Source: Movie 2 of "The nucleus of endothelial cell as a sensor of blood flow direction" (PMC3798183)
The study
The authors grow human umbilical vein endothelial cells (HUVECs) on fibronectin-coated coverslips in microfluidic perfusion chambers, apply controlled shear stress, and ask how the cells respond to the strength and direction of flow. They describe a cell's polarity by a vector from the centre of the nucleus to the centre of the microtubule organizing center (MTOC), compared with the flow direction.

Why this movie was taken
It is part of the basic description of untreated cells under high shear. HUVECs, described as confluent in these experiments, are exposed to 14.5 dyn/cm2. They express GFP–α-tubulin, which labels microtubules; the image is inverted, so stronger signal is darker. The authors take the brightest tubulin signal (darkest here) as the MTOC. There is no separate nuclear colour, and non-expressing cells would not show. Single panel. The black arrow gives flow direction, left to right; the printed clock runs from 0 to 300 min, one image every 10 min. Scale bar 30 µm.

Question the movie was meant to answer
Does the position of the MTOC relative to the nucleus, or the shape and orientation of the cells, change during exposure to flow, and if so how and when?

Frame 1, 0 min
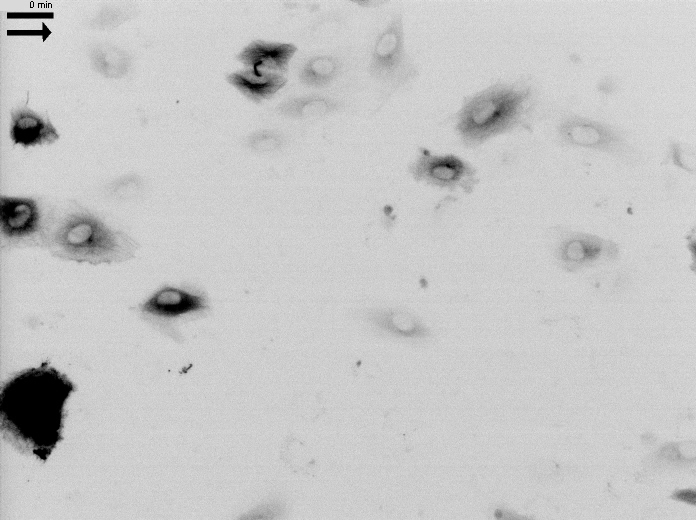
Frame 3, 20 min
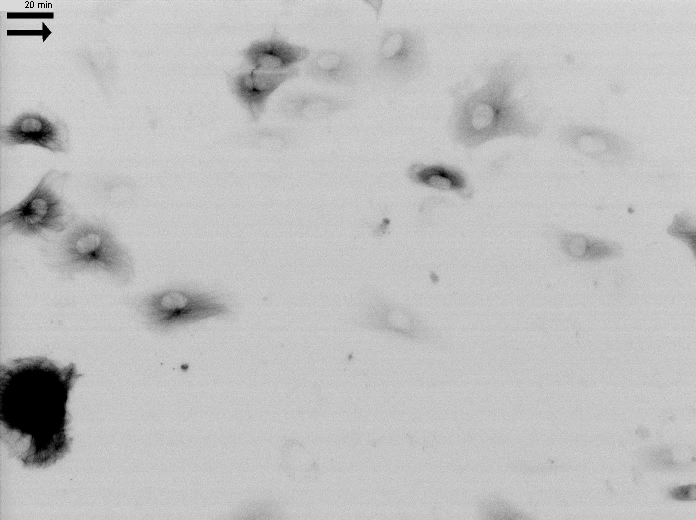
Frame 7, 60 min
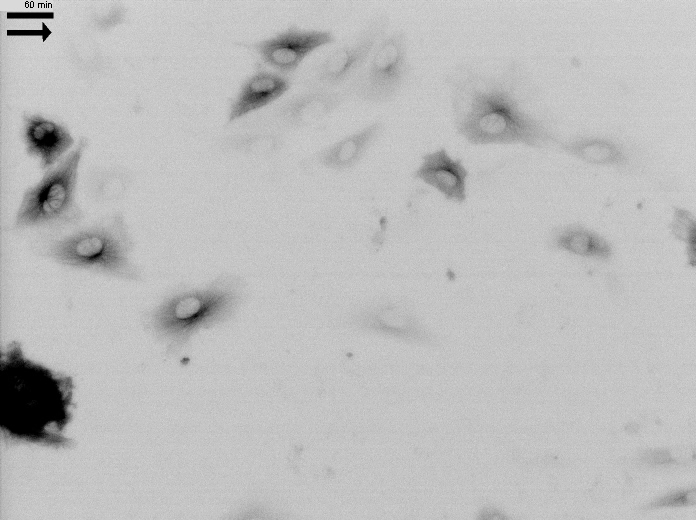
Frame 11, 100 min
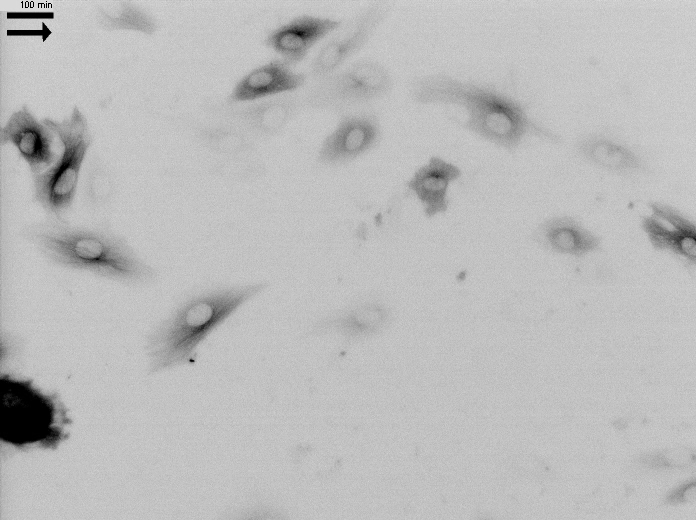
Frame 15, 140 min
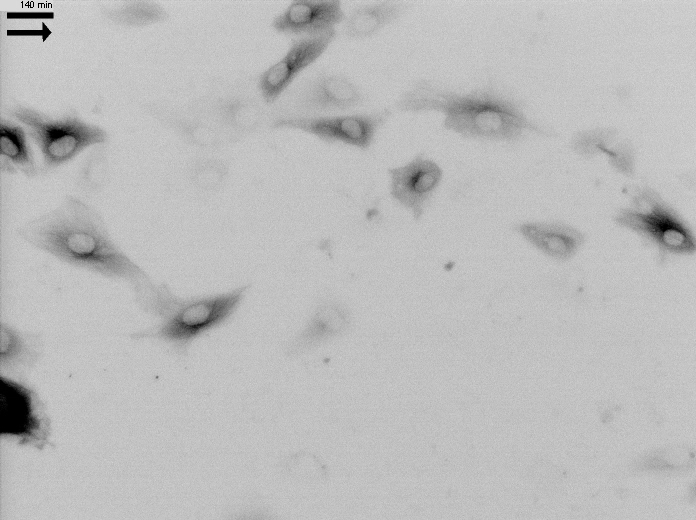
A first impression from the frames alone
Surface specks reverse or start moving upstream at about 100-130 min, before most MTOCs turn. Seen, as approximate contact-sheet readings: the speck right of mid-field drifts steadily downstream by about 20-25 µm in the first 100 min, pauses, then moves upstream by about 45-50 µm by 300 min. The speck beneath the large spread cell stays nearly in place until about 100 min, then travels roughly 90 µm upstream. A tiny speck close to it hardly moves from 140 to 300 min, which argues against stage drift unless it is dirt in the optics. Inference: the moving specks ride on unlabelled endothelial cells, so the monolayer changes direction around 100-130 min. Upstream-facing MTOCs become the majority only at about 140-160 min. If this order is real, collective migration reverses first and the nucleus-MTOC axis follows, rather than the MTOC setting direction.

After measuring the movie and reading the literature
Flow-exposed vessel cells drift, then mostly crawl upstream
In one movie of vessel-lining cells under strong flow, most tracked cells (11 of 16) end up further upstream, 7 of 16 after first moving downstream, while their microtubule centres swing upstream over the same hours; whether movement or swing comes first is unsettled, and the turn is not repeated in the sister movie.

The first reader saw surface specks turn upstream at about 100-130 min, before most MTOCs faced upstream, and proposed that collective migration reverses first and polarity follows.

Three tests went against this. Of nine specks followed from the start for at least 200 min, only one turned between 100 and 130 min; five never made a downstream-then-upstream turn. Specks near a labelled cell agreed with its direction no better than distant ones, 61% against 63%, so it is not shown that they ride on cells. The sister movie at the same shear did not repeat the turn: downstream-then-upstream in 5 of 27 spots, the opposite in 6 of 27.

The three named specks do behave as described: one moves 25 µm downstream and then about 48 µm back, one is nearly still and then travels 92 µm upstream, and one stays within about 1 µm from 80 min on. Opposite movements in the same frames rule out stage drift.

What remains is a broader, more gradual change in this field. Net movement is upstream in 11 of 16 nuclei and 16 of 23 specks, and 7 of 16 nuclei first moved downstream, while none did the opposite. The mean paths turn at 40-50 min. In six cells present throughout, the MTOC is upstream in none at the start, 1 at 100 min, 5 at 150 min and all 6 at the end.

Does motion lead? The axis crosses to upstream about 60 min after the nuclei turn in these six cells (95% 20-110). Yet with half-rise times the interval includes zero (30 min, -10 to 70); the axis turns fastest before upstream speed peaks; with a stricter retreat criterion 4 of 8 cells show the opposite order; and the MTOC itself reaches its furthest downstream point before the nucleus in 5 of 8 and together with it in 3. The order is unsettled. Cause is untested: there is no comparable movie without flow, and the near-zero-shear bubble movie has a weak change of the same sign.

The paper plots the angle but, in the figures and text I read, no migration. Its pooled angle is already upstream by 20-30 min, unlike this field. Upstream migration of confluent endothelium is known. Only the early downstream drift and its timing against the MTOC were not found in print, and that rests on one field. The motion is real; the selected specks overstated its synchrony and the order is unproven.

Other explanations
1. Movement reverses first and the axis follows (about 20%). For: mean beta crosses zero 70 min after the nuclear turn in all 16 cells (95% 0-120) and 60 min after in the fixed six (20-110). In 8 of 8 cells with a crossing it is not earlier than the nucleus's furthest-downstream point (one tie). Against: with a stricter 3 µm sustained retreat, the crossing is earlier than the retreat in 4 of 8 cells (G, L, M, B2). Half-rise times differ by 50 min (-10 to 110; all cells) or 30 min (-10 to 70; six cells), including zero, and the axis turns fastest about 110 min before upstream speed peaks. The MTOC's own furthest-downstream point is earlier than the nucleus's in 5 of 8 cells and equal in 3. Per-cell lags run from -80 to +80 min. Movie 1 lacks the turn.

2. Passive drag on the nucleus (authors' model), about 10% as sole cause. For: early downstream motion of nuclei. Against: in that phase mean beta stays -19 to -28, and 11 of 16 nuclei end upstream. Drag acting together with crawling is not excluded.

3. Local sheet rearrangement, crowding or neighbour pushing unrelated to flow, about 25% as a contributor. For: spread of turning times; Movie 1's upper right cells move downstream while their arrows turn upstream. Not testable without all cells visible.

4. Stage drift, under 3%: opposite movements in the same frames and one static speck.

5. Loose specks rolling or drifting, under 10% for most: net motion is against flow.

Rivals overlap.

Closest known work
Nearest opened: PMC13731646 (passages). Live endothelial monolayers under impinging flow migrate collectively against the flow, with kinematic changes immediately on onset; it also cites migration under constant shear and density-dependent downstream or upstream movement. Same: upstream movement of confluent endothelium. Differs: microvascular cells, shear gradients, no MTOC timing in the passages read.

PMC3798183 (source; opened): MTOC turning in the same cells; no migration measured.

PMC4798962 (passages): HUVEC and retinal polarity against flow, and a model of polarizing and migrating against it; no time order seen in the passages.

PMC4895482 (passages): live zebrafish Golgi polarity, most cells polarized within 4.5 h of vigorous flow; Golgi re-centres when migration stops. In vivo.

PMC8963884, PMC6373915 (search openings only): nucleus-Golgi axis and movement in other cells without flow.

Left as new: only the early downstream drift and its timing against the MTOC, in one field, not repeated in Movie 1.

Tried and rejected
Automatic nucleus detection too noisy; replaced by seeded tracking with montage review; C, D, E, I truncated, F and P dropped.
Movie 1 brightfield velocity mapping passed a shifted-image control but real peaks were weak (median 4.2), so left-channel spots were used.
All-cell MTOC majority timing: affected by cells entering and leaving; replaced by a fixed six.
Specks follow the nearest labelled cell: not supported.
Per-cell lag correlation: uninformative.
Common speck turn at 100-130 min: 1 of 9.

